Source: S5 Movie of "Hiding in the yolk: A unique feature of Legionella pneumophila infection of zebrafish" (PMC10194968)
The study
The authors inject L. pneumophila into zebrafish larvae and follow the bacteria, the host's macrophages and neutrophils, and larval survival.

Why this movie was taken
To look closely at bacteria in the yolk region and the macrophages near them. An mfap4:mCherryF larva (red macrophages) was injected into the bloodstream at 72 h post fertilisation with a high dose (about 10,000) of wild-type, GFP-expressing L. pneumophila (green). Only the yolk region containing bacteria was imaged, by confocal microscopy (40X, 1 µm sections), for about 6 h between 48 and 72 h post infection. Single 3D view: red and green are computer-made surfaces, not raw fluorescence; grey is bright field. Where shown, the yolk boundary (blue in the related figure) was drawn by hand from bright field and the shape of the bacterial mass, so its position is assumed. Yellow outlines are not explained. The caption says mounted ventrally, the figure legend says shown laterally. Printed clock 0:00:00 to 5:51:38; scale bar 30 µm.

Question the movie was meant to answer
Where do the bacteria lie relative to the yolk membrane, and how do the bacteria and macrophages behave over time?

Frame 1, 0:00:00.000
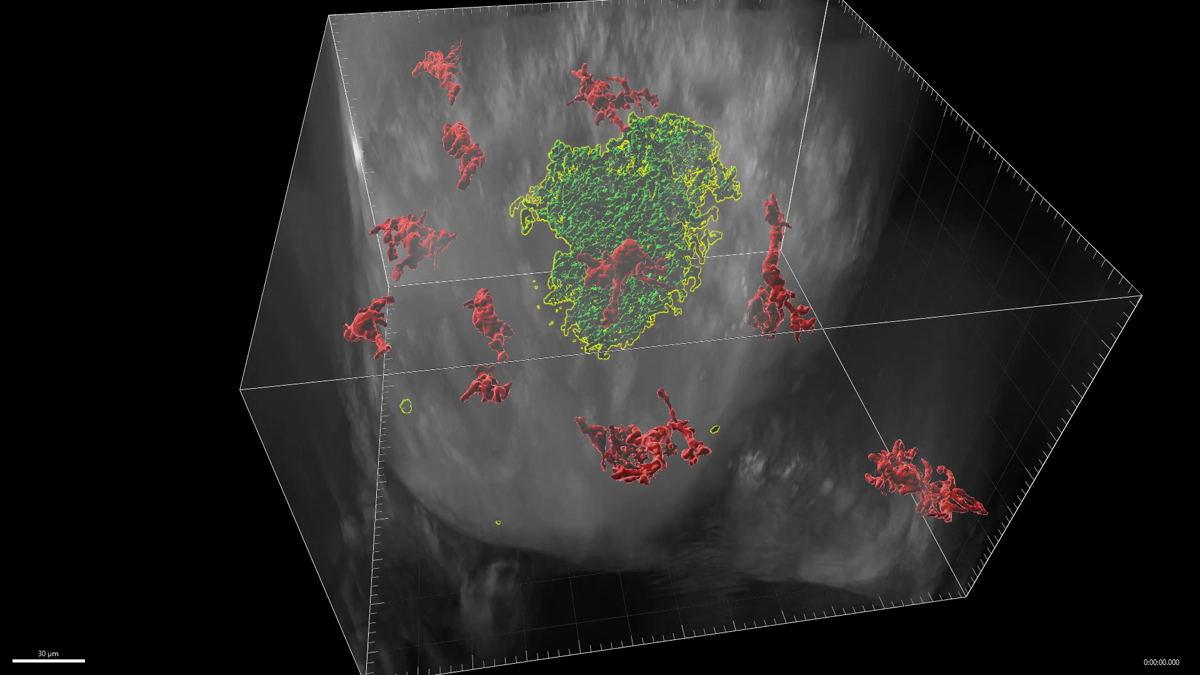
The yolk of a larval zebrafish is a lipid- and protein-rich food store enclosed by the yolk syncytial layer, which passes nutrients to the embryo. Macrophages patrol the tissue over it and normally engulf bacteria arriving by blood. *Legionella* is adapted to survive inside phagocytes: in other work, its Dot/Icm secretion system delivers effectors that turn the phagosome into a replication vacuole. In the yolk, bacteria might instead grow outside cells on a rich supply that phagocytes probably cannot easily enter. The movie tests where the bacteria lie relative to that boundary and whether macrophages can act on them.

More than two days after injection, the bacteria already form one dense mass roughly 100 µm across, far larger than any single macrophage here, so most of it cannot sit inside one such cell. Local multiplication probably built it, though growth has not yet been seen. About a dozen mfap4-positive macrophages or small clusters remain, many with branched processes suggesting active probing. One spreads across the mass and another reaches its upper edge, while most stand apart rather than packing around it. This single projection cannot show whether the overlapping macrophage touches the bacteria or is separated from them by the yolk membrane.

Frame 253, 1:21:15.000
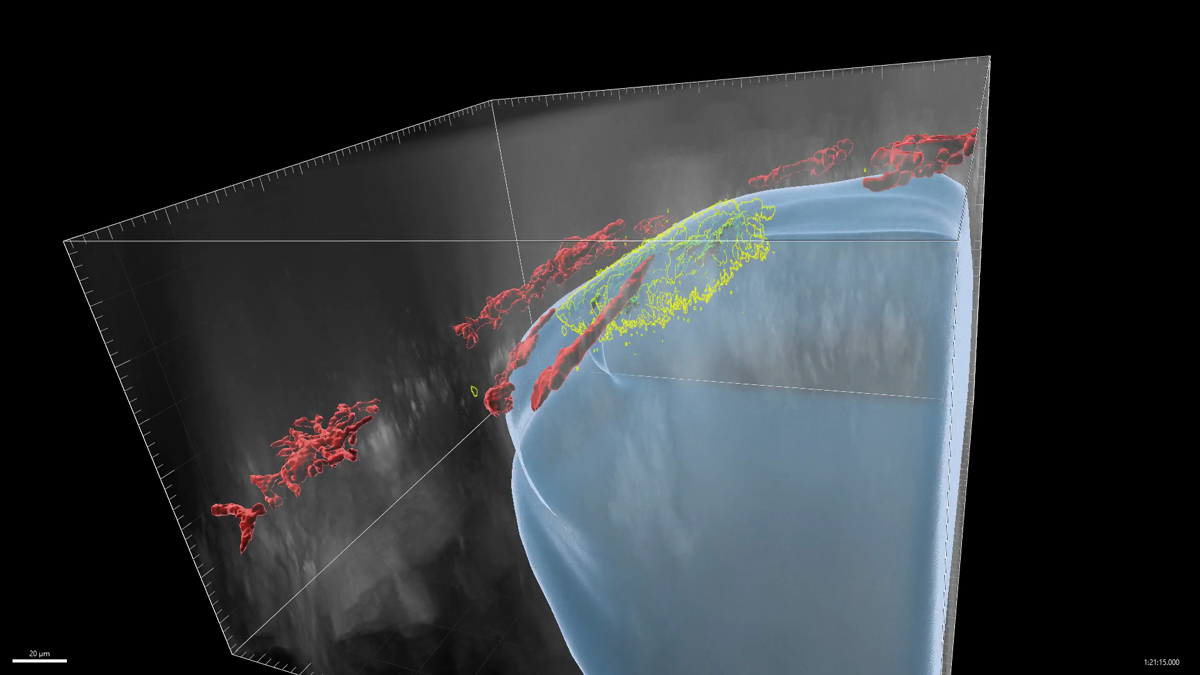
The bacteria appear to occupy a compartment just beneath the yolk surface, while macrophages crawl over the outside. Seen edge-on at 1:21, with the clock held while the view turns, the bacterial mass is a shallow lens whose outer face follows the yolk's curve. Most macrophages form a thin layer along and above it, though one branched cluster stands tens of micrometres off. The boundary was drawn partly from the bacterial mass, so it cannot by itself prove containment, but the layering supports it.

In the preceding 81 minutes, visits to the mass came and went. The macrophage spread over it at the start slid off within half an hour, leaving the mass nearly bare by 0:39; from about 0:58 others moved across it, and at 1:21 cells lay over its margins. Macrophages also overlapped a small outlying bacterial patch at about 0:39–0:48 and again near 1:08, yet it remained. The mass shows no clear growth or clearance. Probably the yolk syncytial layer separates phagocytes from bacteria, although infection might also have impaired engulfment; contact and uptake remain unresolved.

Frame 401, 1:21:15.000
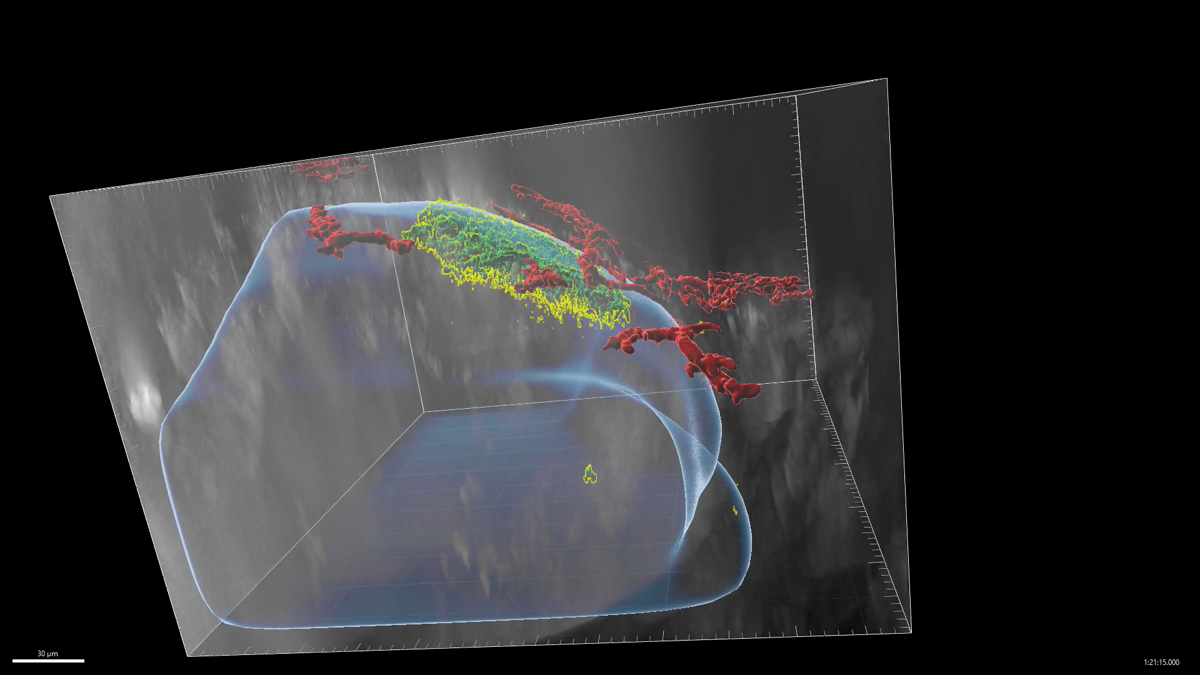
No biological time passes here: the clock stays at 1:21:15 while the view circles the yolk, so changes in the cells' apparent shape and position aren't movement. The turn strengthens the layered reading. From several sides, the *Legionella* mass stays a shallow lens, roughly 100 µm long, beneath the drawn yolk surface. Macrophages that appear to cross the yolk from one angle swing clear of its edge from another, so at least some of that overlap is projection.

The macrophages are also flattened: a cluster that looks broad and branched face-on becomes a thin strip edge-on. In other work, macrophages crawl in the narrow space between the yolk syncytial layer and the overlying skin, which probably shapes them here too. The bacteria's shallow spread suggests growth along the yolk periphery, perhaps after entry from overlying blood. A few macrophages still overlap the mass, so close contact, even across a membrane, remains possible.

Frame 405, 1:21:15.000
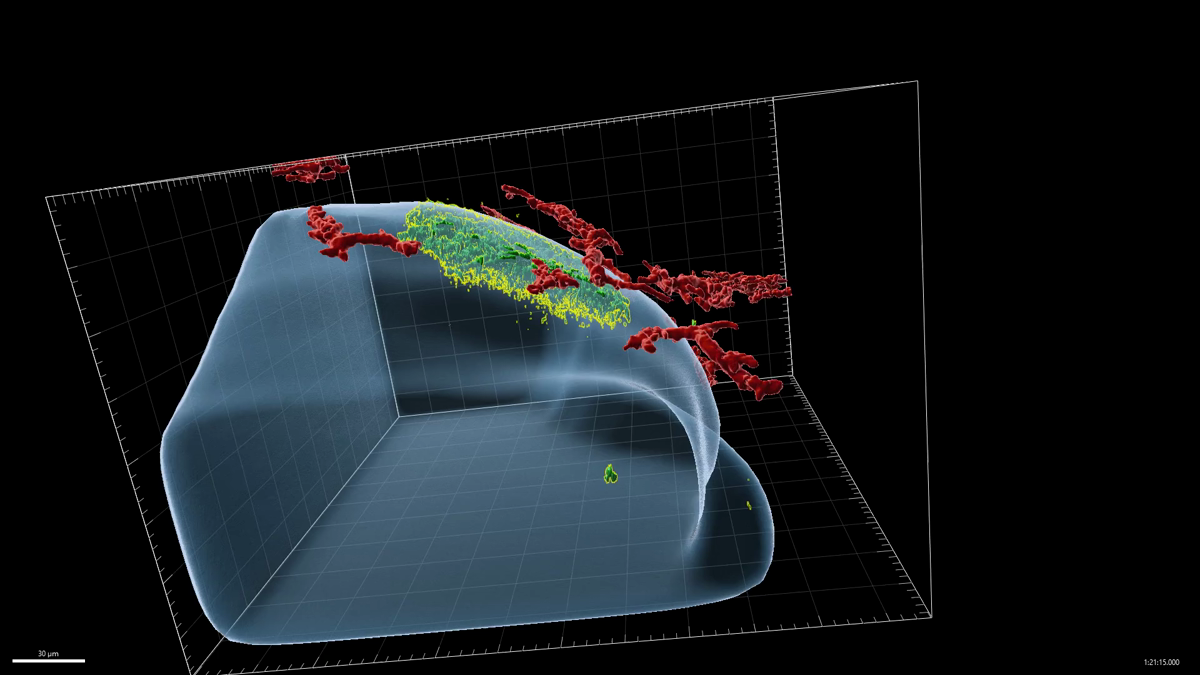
The system has not moved on: the clock still reads 1:21:15, and only the bright field has been removed, exposing the drawn yolk more clearly. The *Legionella* mass hugs the inside of the yolk's curved outer face and leaves most of the imaged interior free of detectable bacteria. Growth therefore seems concentrated near the periphery, perhaps because bacteria spread from a local entry site, though yolk structure or better oxygen supply there could also favour it. The yolk's flat sides are probably limits of the imaged volume, not membrane.

One elongated macrophage, or a pair of cells end to end, reaches the mass's margin, while others lie along its outer side. Tiny bacterial signals also sit apart from the mass, one beside the macrophages near the yolk edge. That one could be engulfed or free bacteria; this view cannot tell, nor show whether the macrophage tip at the margin truly touches the mass.

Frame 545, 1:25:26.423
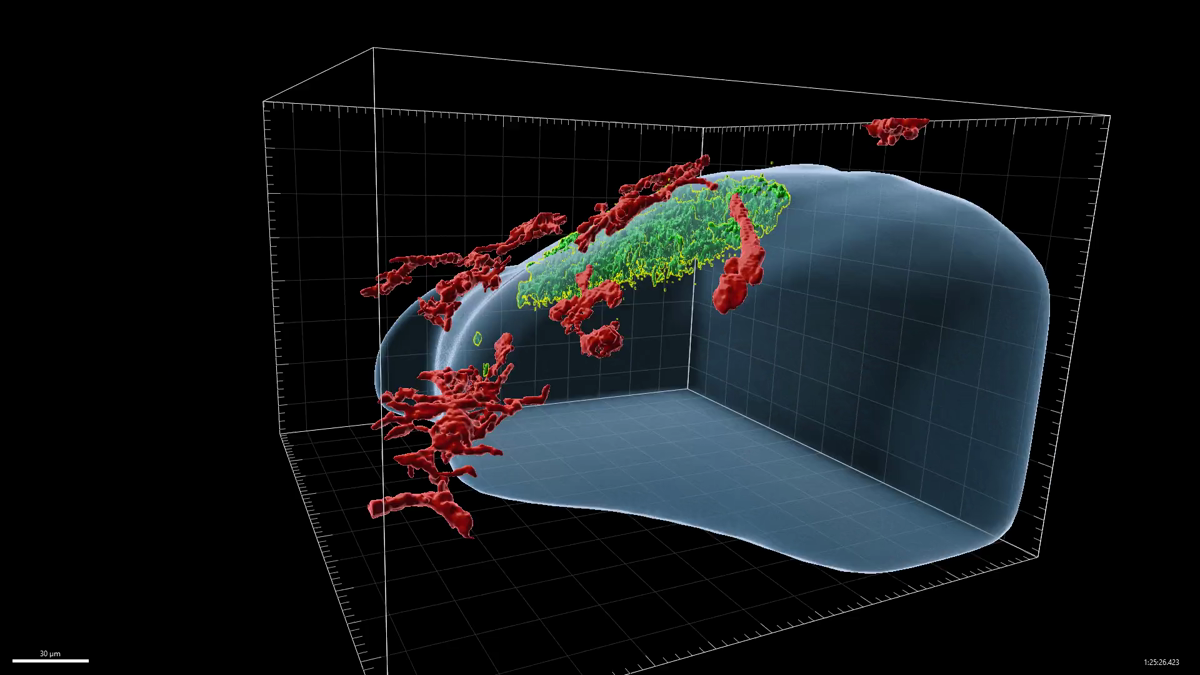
The macrophages remain an outer layer over an apparently confined *Legionella* mass. The clock restarts only near the end and advances about four minutes, but the cells keep the same forms as at 1:21, so this is probably one time point still on display and all the apparent movement is the turning view. Seen from nearly all sides, the macrophages lie along or above the drawn yolk surface. Those overlapping the yolk mostly look unveiled by it, as expected for cells on its near, outer side. Their varied shapes, from a strongly branched cluster on the flank to a smooth, elongated cell whose tip overlaps the mass, suggest active probing or crawling.

The separation is less complete than earlier notes implied: small parts of the mass protrude through the drawn surface near its crest. The hand-drawn boundary may be slightly misplaced there, or some bacteria may lie at or outside the membrane, within macrophage reach. Isolated bacterial patches also persist away from the mass, possibly minor growth sites. Neither uptake nor growth can be judged here, since nothing new was sampled.

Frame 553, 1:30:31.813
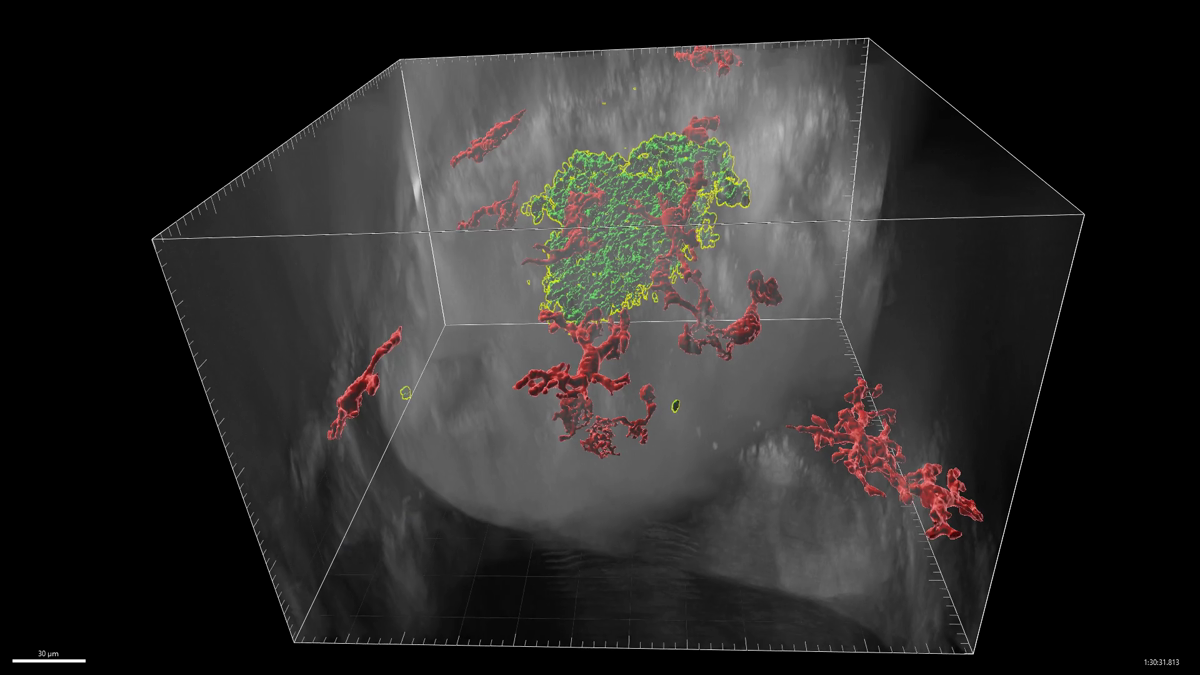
The macrophages are reshaping and moving over the *Legionella* mass without visibly breaking it up. The cells updated once here, probably representing about nine minutes since 1:21, so the rearrangement is real movement as well as the turn to a face-on view. The smooth, elongated cell that reached from outside the mass onto its margin is no longer there, and a branched macrophage now lies along that side; another branched cell overlies the opposite half, and a third reaches several arms to the near margin. Since the edge-on views put these cells in a layer outside the yolk, they are probably feeling along the covering membrane, though direct contact at the margin can't be excluded.

The branched shapes look like exploring cells rather than rounded, bacteria-filled ones. Macrophages on the yolk of uninfected larvae can be branched too (PMC6451432), so the shape alone does not show that they sense bacteria. The small patch near a macrophage process has a visible gap beside it, making engulfment by that cell less likely. The mass keeps its notched, two-lobed form, with no evident growth or clearance, as expected over so short a time.

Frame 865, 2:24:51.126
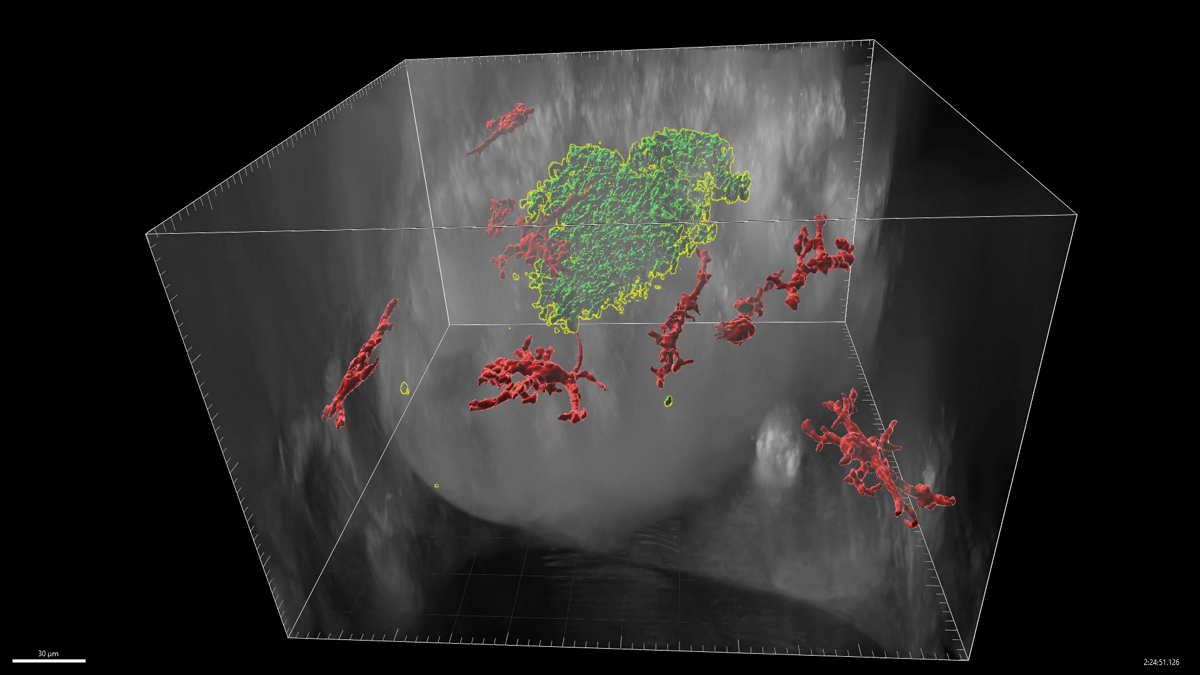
The macrophages keep patrolling the yolk surface, but their visits to the *Legionella* mass are temporary and leave it intact. Over these 54 minutes, the cell over its near lobe slides off and stretches out, with its tip still at the margin. The cell that had reached several arms to the margin withdraws most of them and gathers beside it, while a new macrophage crawls in from the flank. Only one cluster still overlaps the mass, at its far edge, so recruited cells aren't accumulating there.

The isolated bacterial patch gives the most telling encounter: midway, a macrophage extends over it, then retreats, leaving the patch in place and similar in size. The cell therefore did not carry it away. Probably the yolk membrane lies between them, though bacterial resistance to uptake or overlap at different depths would look the same. The mass keeps its notched outline, without clear growth or clearance; slow expansion could escape notice.

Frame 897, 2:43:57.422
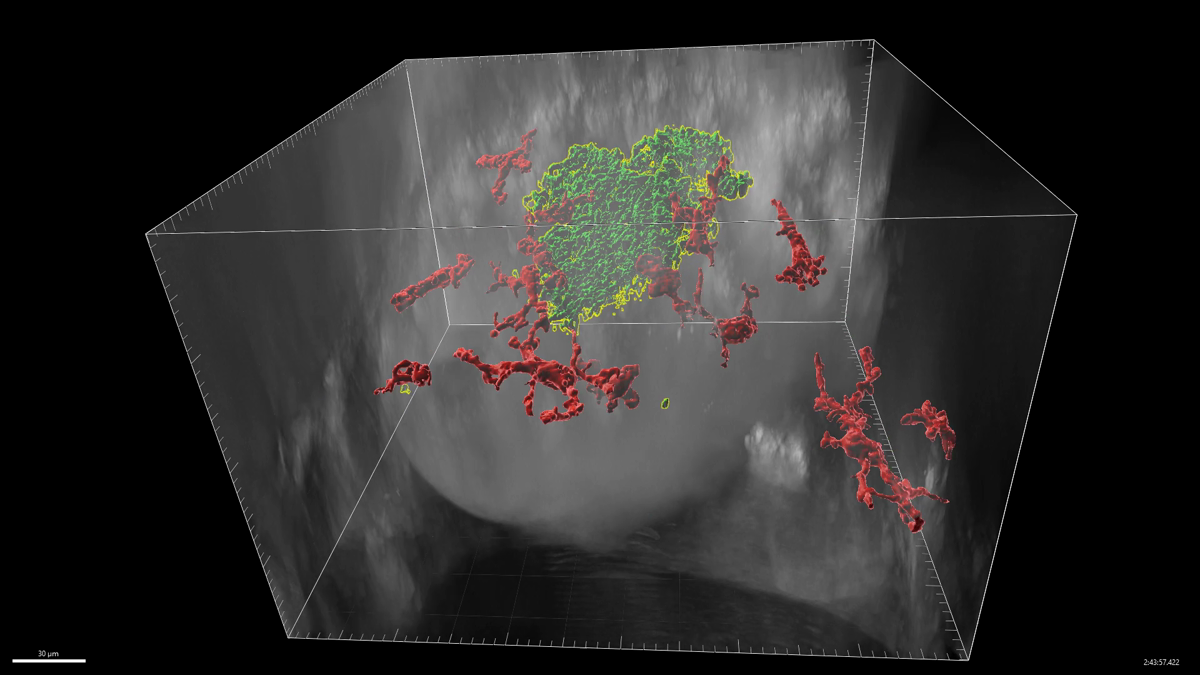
The macrophages are converging on the *Legionella* mass again, this time from several sides, and still not dispersing it. Over 19 minutes, the single cell touching its near margin gives way to branched cells that overlap that margin and climb along the flank. More cells line the opposite side, and a large branched macrophage beside the near tip raises a process toward the bacteria. This weakens my earlier remark that cells aren't accumulating, though earlier visits proved brief. Bacterial products or signals from stressed yolk cells could be attracting them, but ordinary patrol could produce a similar gathering.

The surfaces update in jumps of about nine minutes, so some newly visible cells may have entered the imaged volume or crossed the detection threshold.

The cells remain mobile: one on the outer flank contracts, then elongates. The isolated patch stays put at constant size. The smaller patch near the yolk edge fares differently: a macrophage moves against it, and its visible area drops to about half at 2:34 and is still about a quarter below its earlier size at 2:44. The cell may be hiding part of it or taking up some bacteria. The main mass keeps its outline, consistent with a barrier or failed uptake.

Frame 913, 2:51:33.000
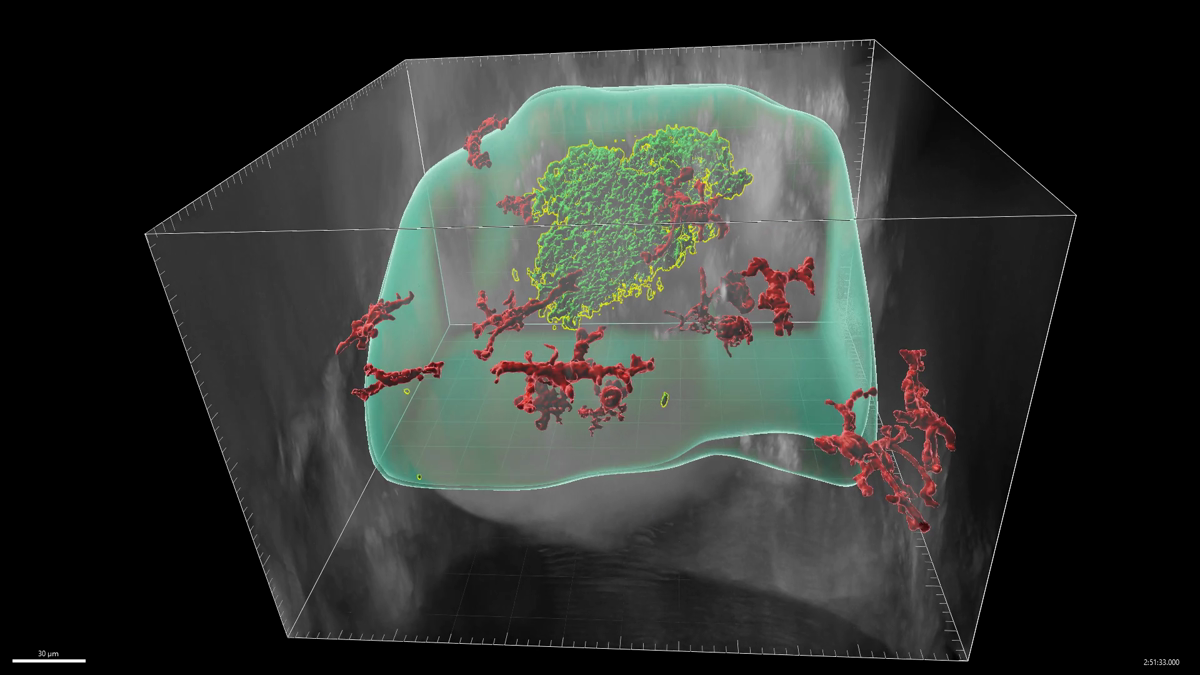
The macrophages that had gathered around the *Legionella* mass are already loosening their hold, so the convergence looks more like passing patrol than lasting recruitment. The surfaces update only once here, about nine minutes of sampling, so cell identities and paths are uncertain. Along one flank, the chain of branched cells thins to a small cell at the margin and an elongated one laying a process over the near tip. On the opposite side, a cell still overlaps the notched lobe and now extends a long arm across the mass. Nearby, a smooth, elongated macrophage appears to become strongly branched, as expected of a cell switching from crawling to probing.

The mass keeps its outline beneath these contacts. The compact macrophage at the small yolk-edge patch gives way to one stretched toward the yolk edge, and the exposed patch is now only about half as wide as before, so partial uptake or dispersal there is possible. The drawn yolk encloses the mass, but it has been redrawn with a different shape from the one at 1:21, which shows how uncertain the boundary is. A tiny bacterial signal near the yolk's corner is not new: it has flickered in and out there since the start.

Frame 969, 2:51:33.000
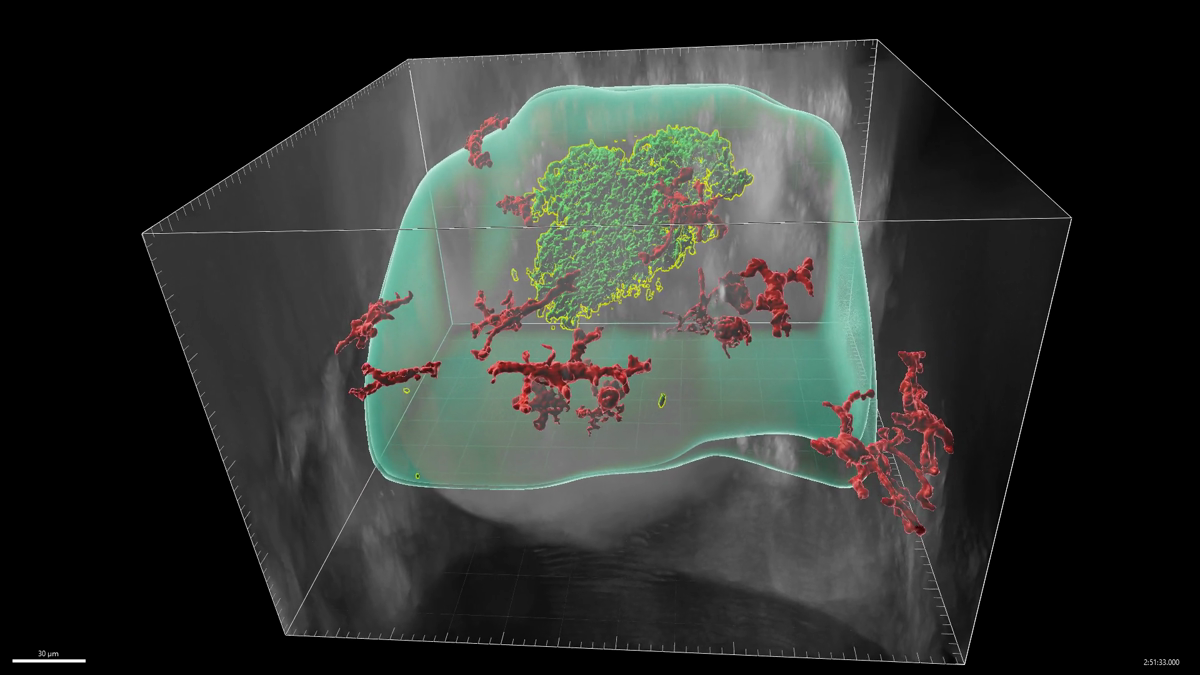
The macrophages and *Legionella* have not moved on: the clock stays at 2:51:33 and only the viewpoint rocks slightly before nearly returning. The large branched cluster at the yolk's far corner shifts against the drawn edge as the view tilts, which is parallax, not crawling. That fits cells lying at a different depth from the yolk wall, probably in the tissue outside it.

The tilt is too small to settle whether the macrophages overlapping the bacterial mass touch it. Those cells, and the rounded parts of the clusters on the near flank, look dimmer than neighbouring arms. Cells were dimmed in the same way when no yolk surface was drawn, so the bright-field slice is probably veiling whatever lies behind it, and the dimming does not place any cell inside the yolk.

